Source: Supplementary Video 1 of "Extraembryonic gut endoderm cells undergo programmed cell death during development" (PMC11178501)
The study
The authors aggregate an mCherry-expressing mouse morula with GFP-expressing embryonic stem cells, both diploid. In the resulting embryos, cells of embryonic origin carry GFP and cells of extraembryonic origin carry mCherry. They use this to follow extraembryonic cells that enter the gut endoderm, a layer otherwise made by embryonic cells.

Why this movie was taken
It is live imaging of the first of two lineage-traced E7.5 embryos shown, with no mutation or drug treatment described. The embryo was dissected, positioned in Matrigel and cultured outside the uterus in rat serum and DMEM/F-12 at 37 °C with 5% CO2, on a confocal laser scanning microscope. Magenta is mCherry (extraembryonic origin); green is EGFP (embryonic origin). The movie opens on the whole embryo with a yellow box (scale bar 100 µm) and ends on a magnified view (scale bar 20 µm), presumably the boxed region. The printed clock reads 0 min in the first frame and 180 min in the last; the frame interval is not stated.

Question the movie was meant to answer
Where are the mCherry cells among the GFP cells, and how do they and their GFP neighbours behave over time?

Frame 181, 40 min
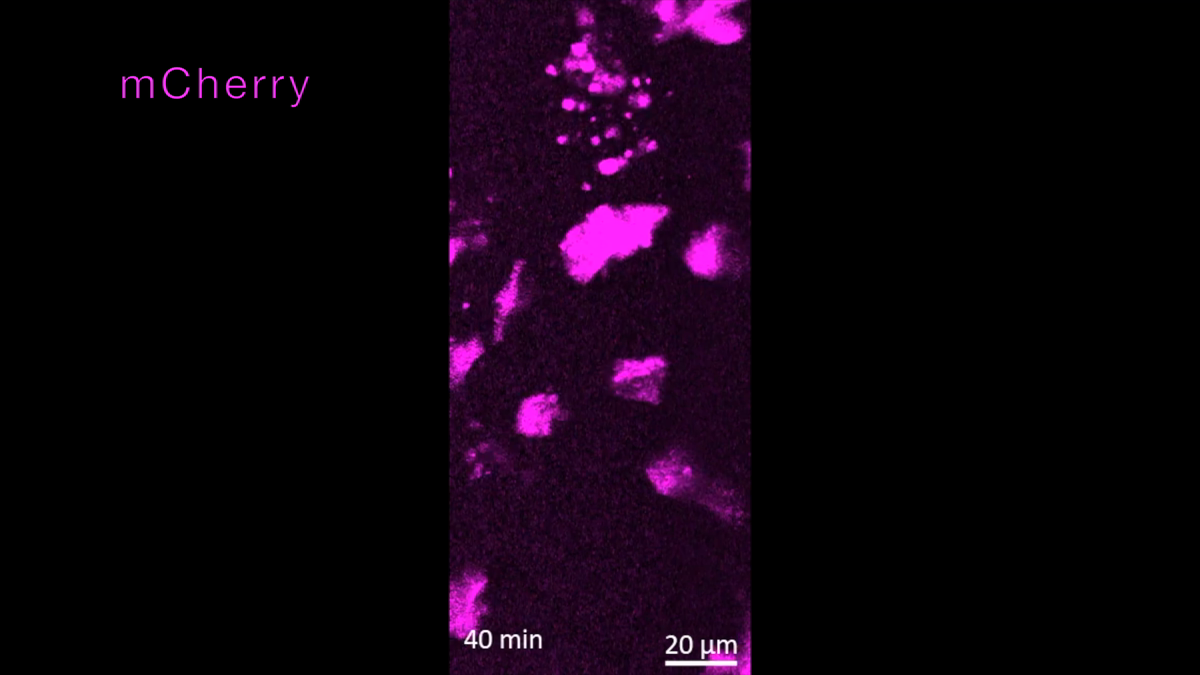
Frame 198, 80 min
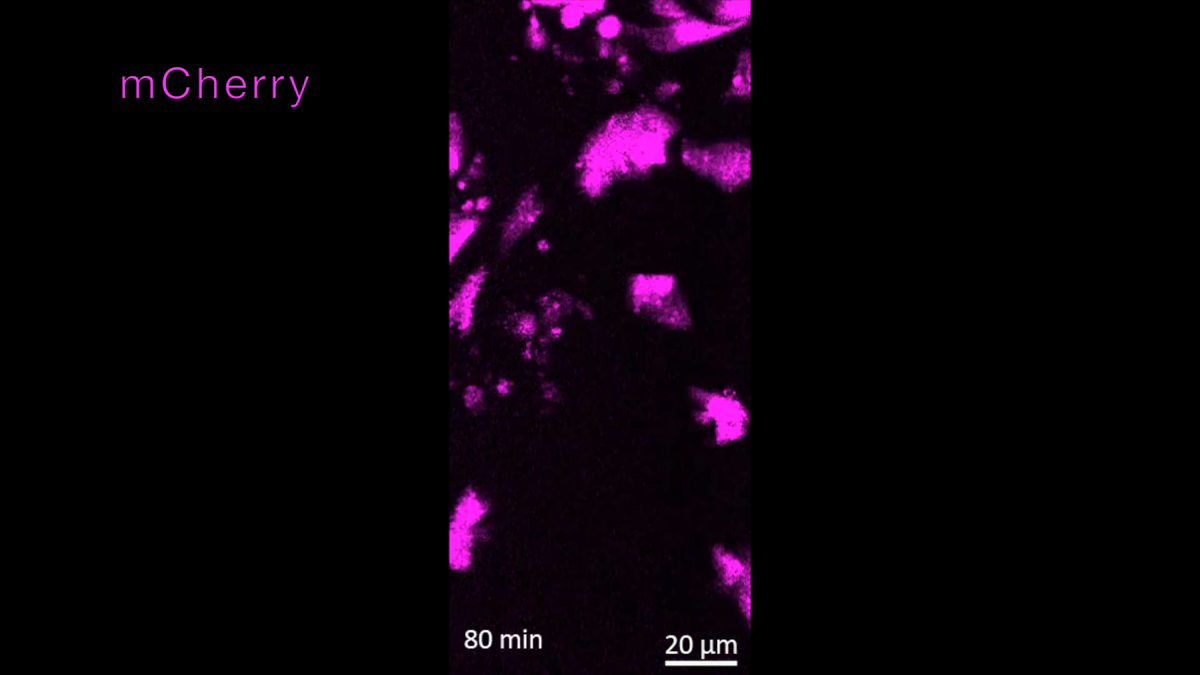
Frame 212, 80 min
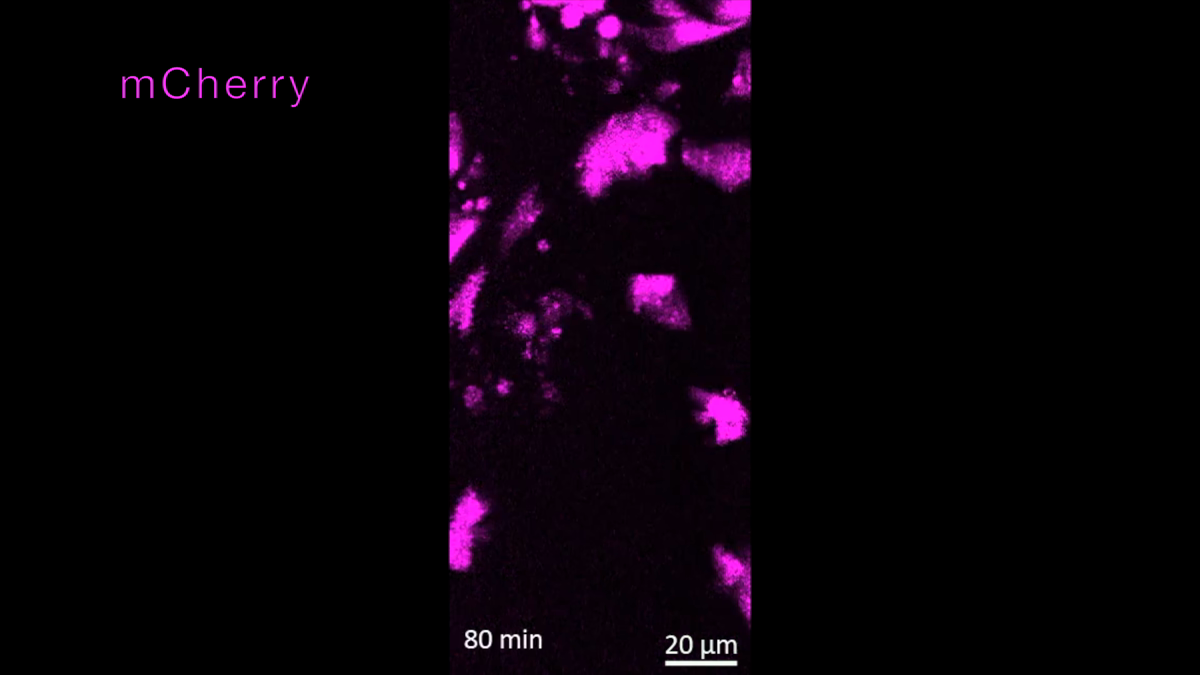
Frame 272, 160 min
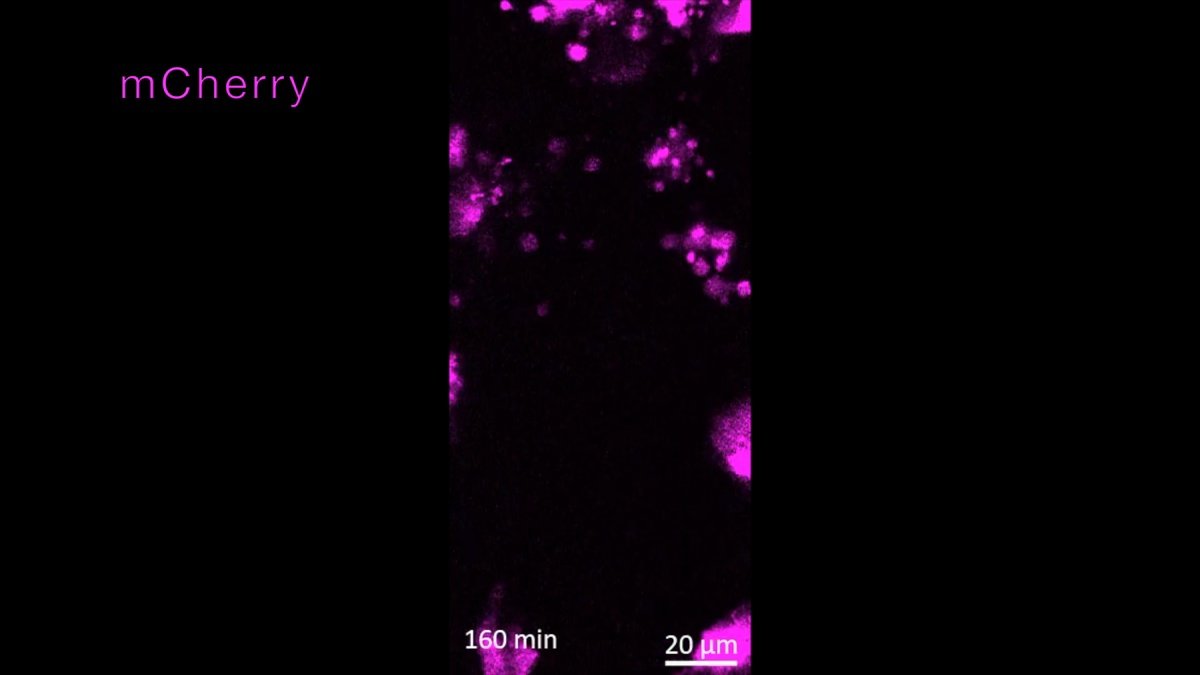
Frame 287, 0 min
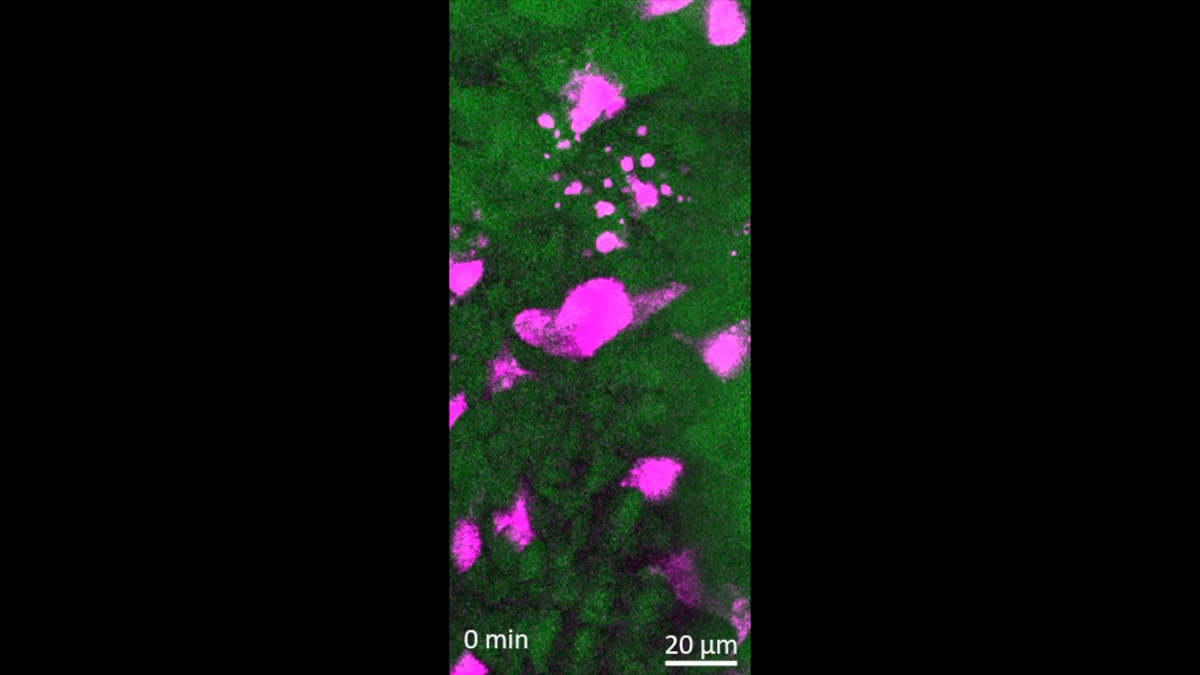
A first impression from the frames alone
MCherry cells fragment selectively inside a moving, closed sheet, with no matching EGFP fragmentation visible. Frames: at least three mCherry cells go from whole to clusters of round bodies within about 20-60 min while nearby mCherry cells stay intact. Inference: this looks like apoptosis limited to a subset of extraembryonic-derived cells, so ancestry alone is not enough to cause death; an extra state or trigger is needed. It goes to the centre of the question the movie was meant to answer. The lineage bias is less certain, because diffuse EGFP would hide EGFP fragments.

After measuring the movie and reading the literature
Extraembryonic gut cells break up one by one
In three cultured mouse embryos, 5 of 13 gut cells of extraembryonic origin with a followed fate broke into round fragments within three hours, which the source paper already reports as programmed cell death; the movies cannot show whether embryonic neighbours die the same way.

Two things could not be tested: whether EGFP cells die too, and what makes one mCherry cell die before its neighbour. What is seen is that 5 of 13 followed extraembryonic gut cells, in three embryos, break into round bodies.

In Video 1 a star-shaped, a flank and an angular cell go from compact to clustered within about 20-60 min, at 20 min sampling; a fourth is probable. The selectivity is weaker than reported. Neighbours are whole at the moment each cell breaks, but only one is followed whole to 180 min, having entered from below; three others fade or are lost. Fading is uninformative because display background and saturation fall. Better evidence comes from Video 2, where 1 of 6 breaks and 5 stay whole, and Video 3, where 1 of 3 breaks and its pieces gain LysoTracker. The authors chose these crops, so the counts are not rates.

The lineage bias is not testable here. Green granules are magenta display colour. Simulated EGFP clusters 25% brighter than surroundings are found no more often than blank texture early on, and later the blank itself triggers in 35-57% of trials.

The best explanation is the authors' own: programmed death of extraembryonic gut cells and clearance by neighbours. Fig. 2b shows this movie with two of these cells marked, and the text states that they die and fragment over 2 h. Caspase staining, LysoTracker and p53 knockouts support it. One caution: the p53 effect is plotted at E13.5, while at E9.5 the posterior mCherry share is similar with and without extraembryonic p53, so p53 control of these E7.5 deaths is inferred.

Why only some die in 3 h is open. The paper reports more foci anteriorly and later loss posteriorly, and a rough count agrees at whole-embryo scale. Inside the box the order was not anterior-first: the flank cell broke before the more anterior angular cell. Random staggering explains this; so would an individual state, which nobody measured in what I read. Ancestry is therefore insufficient only within this window. The authors themselves leave cell competition open. The nearest other paper opened describes p53-linked loss of epiblast cells at an earlier stage.

Cleaved CASPASE3 scored by lineage at matched positions would settle the lineage question; a p53 reporter followed to death or survival would address the trigger. The finding itself is in the source paper.

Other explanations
(a) EGFP cells die equally at E7.5 but are hidden. Movies do not exclude it; later selective loss and p53 rescue argue lineage bias overall but are not an E7.5 rate. About 15%. (b) Culture or phototoxicity as sole cause: under 5%; foci at 0 min and CASPASE3 in lineage-traced E7.5 embryos. Contribution to the number of deaths: about 20%, no control. (c) Focus, bleaching, display scaling: under 5% for the 5 fragmentations; likely contributes to the 3 faded or lost cells, which could also be deaths. (d) A state or local trigger separating neighbours: about 20%. For: whole cells beside dying ones (Videos 2 and 3), non-anterior-first order in Video 1. Against: random timing predicts the same, and no state was measured. (e) Cell competition losers: raised by the authors as untested; cannot tell.

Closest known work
PMC11178501 (source, opened): same movie, same cells, same conclusion, plus caspase, LysoTracker and p53 evidence; nothing in the confirmed observation is new beyond our counts (5 of 13). PMC5932021 (opened in passages), nearest other paper opened: p53/mTOR-linked elimination of about 35% of epiblast cells, 5.5-6.25 dpc; same kind of partial loss, but other lineage, earlier stage, and fitness rather than origin. PMC8085119 and PMC10971546 (abstract openings only, not opened): clearance by neighbouring blastomeres in blastocysts; PUMA and NOXA in pluripotent cell competition. Left as new: nothing established, only the untested question of why one neighbour dies first.

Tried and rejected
EGFP fragments: granules seen in green are mCherry display colour. First spike-in lacked a blank; repeated with one. Total mCherry area and object counts rejected as a death rate: cells leave the crop and display background drifts. My earlier statement that several Video 1 neighbours stay compact to 180 min was checked and narrowed to 1. Strict anterior-first timing inside the box rejected. Anterior small-object excess kept as rough support only. LysoTracker overlap judged by eye. Searches found no independent paper on live death of these cells.

